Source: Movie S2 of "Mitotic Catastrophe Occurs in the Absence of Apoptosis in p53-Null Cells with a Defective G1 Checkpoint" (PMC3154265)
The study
The authors use UV-inactivated adeno-associated virus (AAV), which triggers a DNA damage response without damaging the host genome, to ask how cultured human cancer cells with different checkpoint defects respond, and whether cell death linked to mitosis requires apoptosis.

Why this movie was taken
It is the untreated (uninfected) control for a matching movie of AAV-infected cells. The cells are U2OSp53DD, human osteosarcoma cells expressing a dominant-negative p53. There is no fluorescent marker: this is transmitted light, apparently plain brightfield (the legend mentions phase contrast only for infected cells), with a 20× objective. Single panel, 50 frames. Images in the experiment were acquired every 5 min during 16 h, but the interval and length of this clip are not stated; no clock or scale bar is visible in the first and last frames. The caption cites Figure 1d, but the time-lapse is in Figure 1e, so this is probably a lettering slip.

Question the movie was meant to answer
How do untreated cells of this line behave over time, in shape and in any division they attempt, and how long does any such division take?

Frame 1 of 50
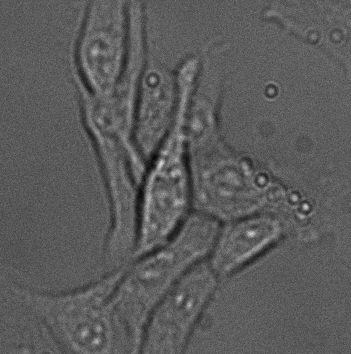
These U2OS osteosarcoma cells are adherent and are seen here mostly in interphase: each spreads on the dish through actin-based protrusions and adhesions, and presses against its neighbours along shared borders. Several nuclei still hold compact, refractile nucleoli, most clearly in the cells at the lower edge of the group, which means ribosomal gene transcription has not been shut down for mitosis. No cell is rounded, and I see no metaphase plate or cleavage furrow.

The cells express dominant-negative p53, which should blunt p21 induction and weaken the G1 arrest and sustained G2 arrest that p53 normally supports. Without viral DNA to trigger damage signalling, they should enter mitosis in the ordinary way: adhesion loss that in other human cells begins in G2 (PMC6122981), Cdk1–cyclin B activation and rounding, chromosome alignment, then anaphase and cytokinesis. This control sets the normal shape changes and duration against which infected cells are judged.

The spindle-shaped cell in the middle of the cluster stands out. Its thick, high-contrast edges and granular cytoplasm suggest that it is taller and less spread than the flat cell beside it, whose margin is barely visible. It might be retracting before mitosis, or simply be squeezed by its neighbours or migrating; one frame cannot distinguish these.

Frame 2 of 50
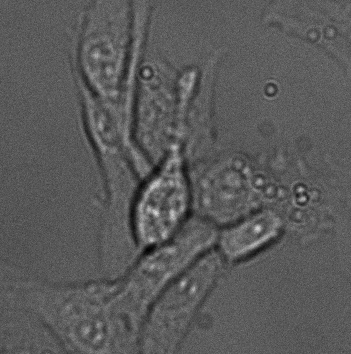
The spindle-shaped cell in the middle of the cluster is pulling its cytoplasm into a compact body, which favours rounding for mitosis over the passive squeezing I considered earlier. Its body has shortened and widened into a teardrop with a thicker, higher-contrast rim. Its upper arm has thinned to a narrow neck, while the blunt tip has drawn in only slightly, as if still anchored.

In other cultured cells, adhesion complexes are already being lost in G2, when cyclin B1 accumulates and CDK1 is held inactive (PMC6122981); as mitosis begins, RhoA and myosin II stiffen the cortex. That would fit here, with adhesions probably failing along the sides before the tip. The coarser granularity is consistent with organelles crowding into a taller cell, but I cannot make out condensed chromosomes, so prophase is a guess. Retraction of a migrating cell's tail would look similar until the body becomes a sphere.

The neighbours remain spread, and several keep their nucleoli, so the change is specific to this cell, as expected in an unsynchronised culture.

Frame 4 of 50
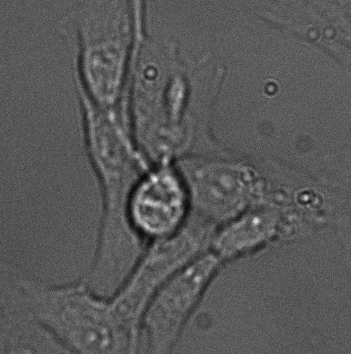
The central cell has entered mitosis and appears to be aligning its chromosomes on a metaphase plate. Its body has closed from a teardrop into a near-sphere, and a band across the middle, broad and irregular at frame 3, is now a narrow bar with smoother zones on either side. The bar is probably condensed chromosomes gathered by kinetochore microtubules and motors, with the spindle excluding organelles beside it. This settles the earlier doubt between mitotic rounding and tail retraction. Without a DNA label, I cannot tell whether every chromosome is aligned.

The bar lies across the cell's former long axis, so the spindle probably runs along it. In other cultured cells, retraction fibres preserve such a memory of the spread shape. Here thin, beaded strands still reach from the upper side of the body, and the arm's blunt tip persists beyond them, probably still anchored.

This took two frame intervals, about 10 min if the clip keeps the 5-min spacing. The neighbours remain spread.

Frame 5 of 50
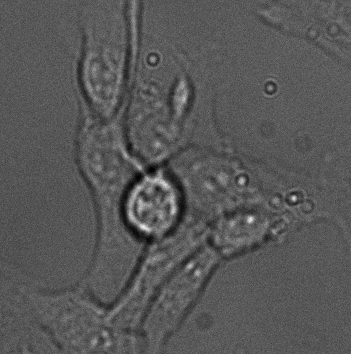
The mitotic cell is still rounded and has not begun anaphase. The narrow bar I took for a metaphase plate has given way to an irregular, branched mass in the middle, with no elongation and no furrow. Calling this metaphase alignment at frame 4 was therefore premature. Either chromosomes are still being captured and moved to the equator (prometaphase), or the spindle has rocked or tilted so that the plate is no longer edge-on. Brightfield alone cannot separate these, because clustered organelles add to the same texture.

The cortex has meanwhile drawn the body closer to a sphere, with a more even rim, probably through myosin II tension and osmotic pressure. The beaded strand from its top toward the blunt tip is no longer distinct, while the tip persists as a compact lens, perhaps a remnant still anchored. The strand to the upper left remains, though it could be a neighbour's border. The surrounding interphase cells stay spread.

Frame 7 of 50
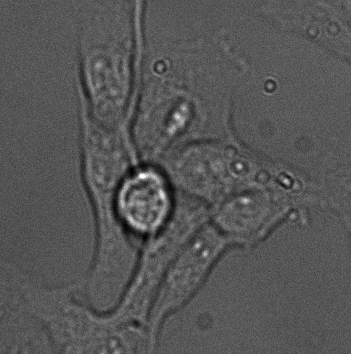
The mitotic cell is still held before anaphase. It stays rounded, with no furrow or sustained elongation along a spindle axis, and no narrow plate has returned; its centre is now a broad, finely granular mass with a clearer rim beneath the cortex. That fits chromosomes still congressing, or a plate seen tilted or face-on. In other cells, unattached kinetochores keep the spindle checkpoint active and so block APC/C–Cdc20, but whether that explains this pause is a guess. From the near-sphere at frame 4, rounding has lasted three intervals, about 15 min at 5-min spacing, which is unremarkable.

The compact lens that formed from the mother's arm tip is being drawn in: its distance from the cell's centre has fallen from about 1.8 cell diameters at frame 5 to 1.4, and it is shorter and beaded, with a faint trail toward the cell. This weakens a still-anchored remnant and favours continued retraction of the mother's own arm. Because the lens lies over the flat neighbour, that cell could instead be carrying it.

The interphase neighbours keep remodelling: the upper flat cell shows a ruffled outer margin, and the cell to the lower right has lost its thick, high-contrast edge, probably by flattening.

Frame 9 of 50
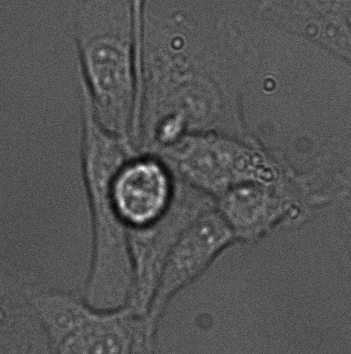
The mitotic cell appears to be gathering its chromosomes at the equator again, with anaphase not yet begun. The granular mass of frame 7 has resolved into an irregular oblique band across the middle, visible in both frames 8 and 9, with darker cytoplasm on either side. Congression towards metaphase, or a tilted plate turning edge-on, would both look like this. Because the similar bar at frame 4 did not last, I hold the metaphase reading as probable only. The body has not measurably elongated, and there is no split band or furrow.

The cortex is smoother and its dark outline more even, fitting a tightly rounded cell of unchanged diameter. Five intervals have passed since the near-sphere at frame 4, about 25 min at 5-min spacing, so there is no sign of a prolonged arrest.

The refractile lens has closed to about 1.1 cell diameters from the mitotic cell's centre and now touches the border of the upper flat cell, whose nucleus is distinct from it. Its steady approach fits retraction of the mother's arm tip, but contact with the neighbour's margin means it could still be carried by that cell.

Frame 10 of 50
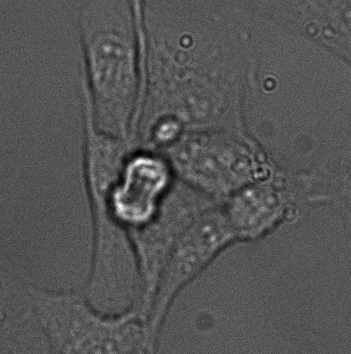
The mitotic cell has passed through anaphase and begun cytokinesis within one frame interval. Its body has elongated at right angles to the band at frame 9 and pinched into two lobes. The single central band is gone. A bar now lies across the upper lobe, with a fainter granular mass near the end of the lower one, probably the two separated chromosome sets. This supports frame 9 as metaphase and suggests the spindle checkpoint was satisfied.

In other animal cells, APC/C–Cdc20 then triggers loss of cohesin and cyclin B, and the spindle midzone activates RhoA at the equator, where actin and myosin II constrict the cortex. The broad waist here fits an early furrow, still open between the lobes.

From near-sphere to furrow took six intervals, about 30 min at 5-min spacing. Control U2OS cells in another study took 35 min from rounding to chromosome segregation (PMC4171625), so this is an ordinary duration for an unperturbed mitosis. The neighbours remain spread and in interphase.

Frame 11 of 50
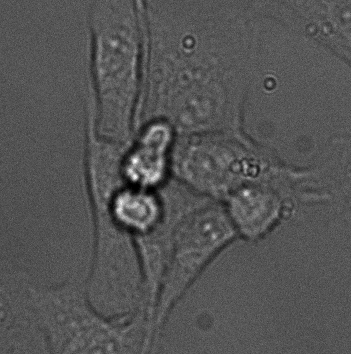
The contractile ring has closed the furrow almost completely within one interval, about 5 min at 5-min spacing. The broad waist of frame 10 is now a deep cleft, and the two daughters seem joined only by a thin neck. In other animal cells, the ring compacts the spindle midzone into an intercellular bridge, which ESCRT-III cuts later, so this is furrow closure rather than proven abscission. The lower daughter is compact around a central mass, probably its chromosomes.

The upper daughter is lobed beside the furrow and has a blunt extension where the refractile lens sat, with the lens no longer separate. After its steady approach, this strengthens the reading that the lens was the mother cell's own arm tip, now reabsorbed by the daughter on that side. Simple overlap, or a new polar bleb, remains possible.

Near-sphere to nearly closed furrow took seven intervals, about 35 min, with no sign of failed cytokinesis.

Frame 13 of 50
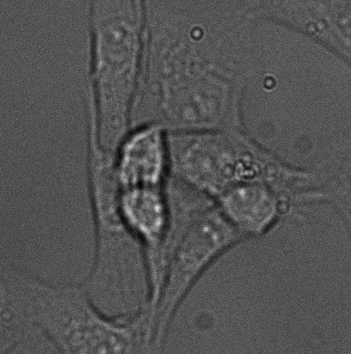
The daughters are leaving mitosis and beginning to change shape, though both are still tall. By frame 12 the upper daughter's lobed body and blunt extension had merged into one smooth, tapered cell, while its sister stayed round; by frame 13 the sister has also elongated, drawing to a point along the neighbouring cells' border. The extension's absorption strengthens the view that it belongs to this daughter and weakens simple overlap. The upper taper may therefore be the old arm being taken in rather than new spreading, and both cells keep thick, high-contrast rims.

In other cultured cells, falling Cdk1 activity relaxes the mitotic cortex and lets integrin adhesions and Rac-driven protrusion return. That probably underlies the lower daughter's elongation. Its compact central mass has become diffuse granularity, consistent with chromosome decondensation, though no clear nucleus is visible.

The cleft has become a broad, flat interface as the sisters press together. A dark boundary still crosses it, which argues against furrow regression; any intercellular bridge, and so abscission, cannot be resolved. Near-sphere to the first elongation of both daughters took about nine intervals, or 45 min at 5-min spacing.

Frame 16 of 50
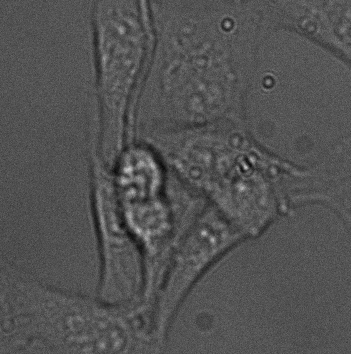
The daughters are leaving mitosis at different rates, and the lower one leads. Its high-contrast rim has faded on the side facing the interphase neighbours, and the base of its tapered arm has widened, as expected if new adhesions and Rac-driven protrusion are flattening it. The upper daughter has instead drawn in its tip and become a compact dome. Its cortex is probably still contractile, or it has yet to find free substrate between its neighbours.

From frame 15, coarse, curved folds and beads appear inside the upper daughter near the sister border. They could be a lobed, reforming nucleus, organelles packed beside it, or surface blebs seen from above; brightfield cannot separate these. One cell's blebbing would not by itself indicate death.

A boundary still separates the sisters, though it is shorter and curved, so nothing shows furrow regression. Abscission remains unresolved 12 intervals after the near-sphere, about 60 min at 5-min spacing.

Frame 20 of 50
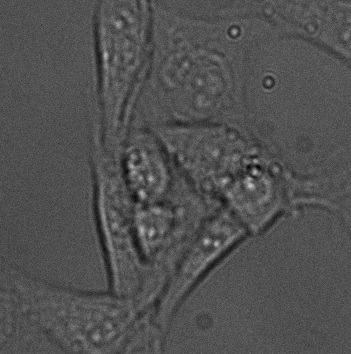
Both daughters are now flattening into early interphase, and the upper one has begun to catch up. By frame 18 its dome had tapered upward again, and its thick rim has since thinned and broken up, as expected if cortical tension falls while adhesions spread the cell. The lower daughter's outline has largely faded toward the interphase neighbours, leaving a thick edge mainly on its opposite side.

The upper daughter's coarse folds were gone by frame 17. Such rapid loss favours surface folds or blebs over the lobed nucleus I offered earlier. Beads persist along its outer edge, but it continues to spread and shows no sign of dying.

Rounded, smoother regions containing a few compact bright spots now appear in both daughters, probably reforming nuclei with nucleoli returning as Pol I transcription resumes. Vesicles could look similar.

A dark boundary still separates the sisters 16 intervals after the near-sphere, about 80 min at 5-min spacing. This further supports successful furrowing, though abscission remains unresolved.

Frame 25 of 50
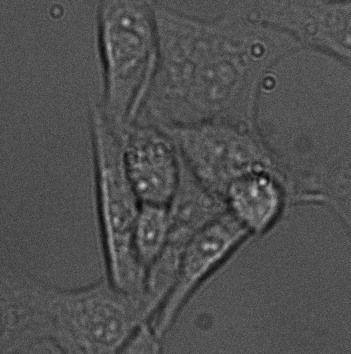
The lower daughter is settling into interphase. Its thick edge has thinned, a tapered process extends from its far end, and the smooth oval I took for a nucleus now holds one prominent compact spot instead of several. In other cultured cells, small nucleoli fuse in early G1 as Pol I transcription resumes, which is probably what this shows.

The upper daughter has not kept pace, so my view that it was catching up was too optimistic. Its body is broader but still tall and barrel-shaped, its rim has darkened again, and beads, either vesicles or small blebs, crowd its outer half. Incomplete adhesion or crowding could explain this; nothing indicates death.

A continuous boundary separates the sisters 21 intervals after the near-sphere, about 105 min at 5-min spacing, although its middle was faint around frames 22–23.

From about frames 21–22, the neighbour at the right corner of the cluster, the same cell that flattened early in the clip, draws into a compact, dark-rimmed body. It may be rounding for a second mitosis, but its single bright, nucleolus-like spot persists beside the overlying beads, and I see no chromosome band. A nucleolus should disappear as mitosis begins, so contraction in interphase is at least as likely.

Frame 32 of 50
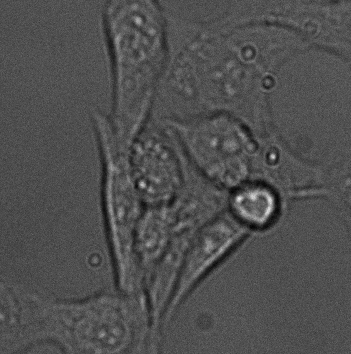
The neighbour at the right corner has rounded almost completely, yet it probably has not entered mitosis. Its uneven body became a near-sphere by frame 30, with a continuous, high-contrast rim, as expected if cortical actomyosin tension rises while adhesions fail. But the bright, eccentric spot it carried when flat stays in the same part of the cell through frame 31 and meets the bright inner rim by frame 32, where a nucleolus should have dispersed by prometaphase. I see no plate or furrow, and its contraction, about ten intervals, is slower than the first cell's rounding. An interphase cell contracting, detaching or starting to die fits better; a refractile inclusion mistaken for a nucleolus would leave mitosis possible.

The spindle-shaped interphase neighbour along the free edge appears to merge its two nucleoli: two spots that had kept a constant spacing until about frame 21 close to half that distance by frame 26 and form one body by about frame 30. Nucleoli in human cells coalesce like liquid droplets (PMC6879204), although a turning nucleus could align them.

The upper daughter is finally flattening: its rim and the sister border have become fainter, fitting renewed spreading. The lower daughter's outline and single prominent spot are also less distinct, probably through flattening or focus. Part of the border remains 28 intervals after the near-sphere, about 140 min at 5-min spacing, so nothing shows the sisters fusing.

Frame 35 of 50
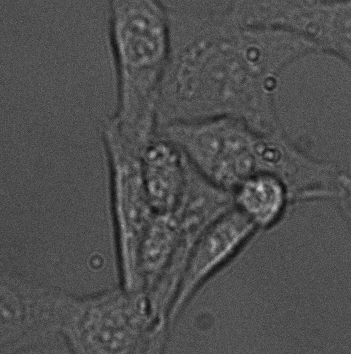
The rounded neighbour is losing its near-spherical form without having divided, which further weakens a second mitosis. Its rim was still continuous at frame 33, but by frame 34 the side facing the cluster had drawn into a blunt point and lost its thick edge, and its interior is now coarsely granular around the same bright, nucleolus-like spot. Locally falling cortical tension or renewed adhesion to its neighbours would fit, so this may be a migrating cell that contracted briefly. No chromosome band, split band or furrow appears, and nothing shows death.

The flat cell above it has re-spread, its beaded edge thinning while its nucleolus-like spots persist, which supports local retraction of that edge earlier.

The upper daughter has narrowed again, with a darker rim and coarse beads at its far end, so calling it finally flattening was premature; its cortex probably still alternates between contraction and spreading. The lower daughter stays flat around a nucleus-like oval. A dark border still separates the sisters, about 155 min after the near-sphere at 5-min spacing.

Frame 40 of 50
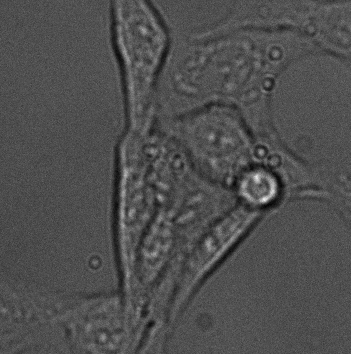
The upper daughter is now spreading in earnest, having lost the tall, contracted form it kept at frame 35. Its dark rim broke up between frames 36 and 38, and its body now blends into the surrounding flat cells, as expected if cortical tension falls while adhesions hold. Ring-like beads outlast the rim and lie farther apart, which favours vesicles over surface blebs for at least some of them. Because it has contracted again before, only continued flatness would confirm the change. The sister border can no longer be traced along its full length, but overlapping thin edges could hide it, so this does not show fusion.

The rounded neighbour was not re-spreading, as I suggested at frame 35: it had lost its point by frame 38 and is now a smaller, even sphere, about three-quarters as wide as the first cell in metaphase and narrower than the adjacent flat cell's nucleus. It has no plate or furrow about 50 min after first rounding (at 5-min spacing), and its bright spot still lies against the inner rim, so it looks unlike a mitotic cell. Detachment, shrinkage before death or sustained interphase contraction are all possible; nothing yet distinguishes them.

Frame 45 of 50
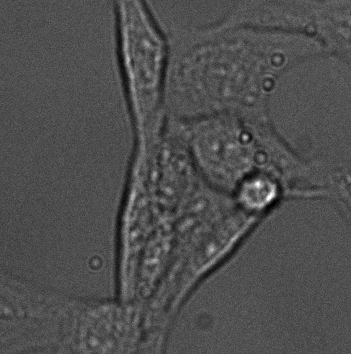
The upper daughter has kept its flattened form for five more intervals, the persistence I asked for at frame 40, so adhesion now probably prevails over cortical contraction. No dark rim returns, and its ring-like beads give way to shifting grains, as expected of vesicles moving in thin cytoplasm. The lower daughter's oval nucleus still holds one nucleolus-like body, now bar-shaped, consistent with interphase; the rounder spot by the free edge is the neighbour's merged nucleolus. The sisters' shared border is still untraceable about 205 min after the near-sphere (at 5-min spacing), which leaves abscission unresolved.

The rounded neighbour has stopped shrinking appreciably but is not quiet. Its outline turns lobed at frame 42 and angular at frame 43, then closes again, and its interior stays coarsely granular. This suggests blebbing or tugging by a contractile cortex. A thin process still links it toward the cell beyond, so it is probably not fully detached. With no plate or furrow after about 75 min of rounding, mitosis is unlikely; without fragmentation, death is not shown.

The adjacent flat cell's outer edge thins by frame 45 while its nucleoli persist, fitting continued interphase spreading.

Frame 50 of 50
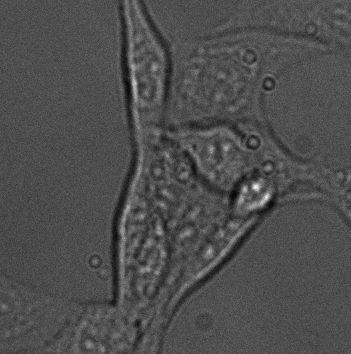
The daughters end the clip spread and without signs of death. Faint margins briefly outline a tapered, beaded territory at frames 46-47, then fade by frame 48 without renewed rounding, so this may be an edge of the upper daughter lifting slightly or coming into focus. The lower daughter's oval persists, but its nucleolus-like bar, clear at frame 47, is lost in a granular texture by frame 50; the single bright spot beside the free edge belongs to the interphase neighbour there. Abscission remains unproven 46 intervals, about 230 min, after the near-sphere at 5-min spacing.

The rounded neighbour loses its sphere from frame 48, becoming lopsided as its rim fades on the side facing the daughters, while the thin process beside it broadens into a curved edge by frame 50. As the rim fades, a bright, eccentric spot stands out where its nucleolus lay before it contracted. That makes mitosis unlikely: after about 100 min, no plate or furrow has appeared and the nucleolus seems never to have dispersed. Local cortical relaxation with renewed adhesion would fit, but it reversed a similar change earlier, and collapse is possible.

The clip therefore documents one clear division: about 30 min from near-sphere to furrow, followed by both daughters persisting and re-spreading, the upper much more slowly.

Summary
These U2OSp53DD cells crawl and press together as flat interphase cells, and one dismantles this spread state to divide. Times assume 5-min spacing, which makes the clip about 4 h. The central cell draws in its arm (frames 1-2) and becomes nearly spherical by frame 4. It shows shifting central bands, probably chromosomes reaching the equator, then elongates and furrows by frame 10, about 30 min after rounding. The cleft is almost closed at frame 11, consistent with actomyosin ring constriction, and the sisters then press together and re-spread. The lower flattens by about frame 20; the upper stays tall and beaded, spreading lastingly only by about frame 40, some 150 min after furrowing. Their final margins merge with those of neighbours, but the lower daughter's oval nucleus can be followed; the single bright spot beside the free edge belongs to an interphase neighbour, whose two nucleoli appear to merge at frames 21-30. Another neighbour contracts from about frame 21, rounds by frame 30 and never visibly divides, and a nucleolus-like spot persists in it. Most other cells stay spread.

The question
Untreated cells mostly remain spread, remodelling their edges, and one completes an apparently normal two-way division. Near-sphere to furrow takes about 30 min (frames 4-10), near-complete cleavage about 35 min (frame 11), and the first elongation of both daughters about 45 min (frame 13). Control U2OS cells elsewhere took 35 min from rounding to chromosome segregation (PMC4171625), so the duration is ordinary and the assumed spacing plausible. No death is seen where the daughters lie, although I cannot follow their outlines reliably after frame 40. In the companion infected clip, by contrast, the central cell rounds near frame 50 and later changes shape and blebs, with no lasting split into two daughters in the frames compared; its spacing is also unstated. The movie answers the question partly: it shows division clearly, but for one cell, with an assumed interval, no DNA label to time mitotic entry and anaphase, and unresolved abscission. The rounded neighbour (frames 30-50) cannot count as a second division.

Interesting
1. The neighbour stays mostly rounded for about 100 min without a furrow, shrinks to about three-quarters of the mitotic cell's diameter, and seems to keep the nucleolus it had when flat. I favour a contracting interphase cell, perhaps detaching or dying, over a delayed mitosis, with moderate confidence because the spot could be another refractile body. H2B-GFP and a nucleolar marker with a caspase reporter or membrane-integrity dye, in longer movies, would separate these.

2. The sisters re-spread at very different rates (frames 16-40). Crowding, unequal adhesion inheritance or unequal cortical tension could explain this. The difference is clear for this pair, but its cause is a guess. Many pairs on isolated micropatterns, with myosin and paxillin reporters, would test it.

3. The mother's arm tip rounds into a lens, approaches the mitotic cell from about 1.8 to 1.1 cell diameters (frames 5-9) and then joins the upper daughter (frames 10-12). This would be a route for regaining cytoplasm left outside the sphere. Confidence is moderate, because the lens overlaps a flat neighbour; sparse membrane labelling in three dimensions would show whether it stays continuous with the dividing cell.

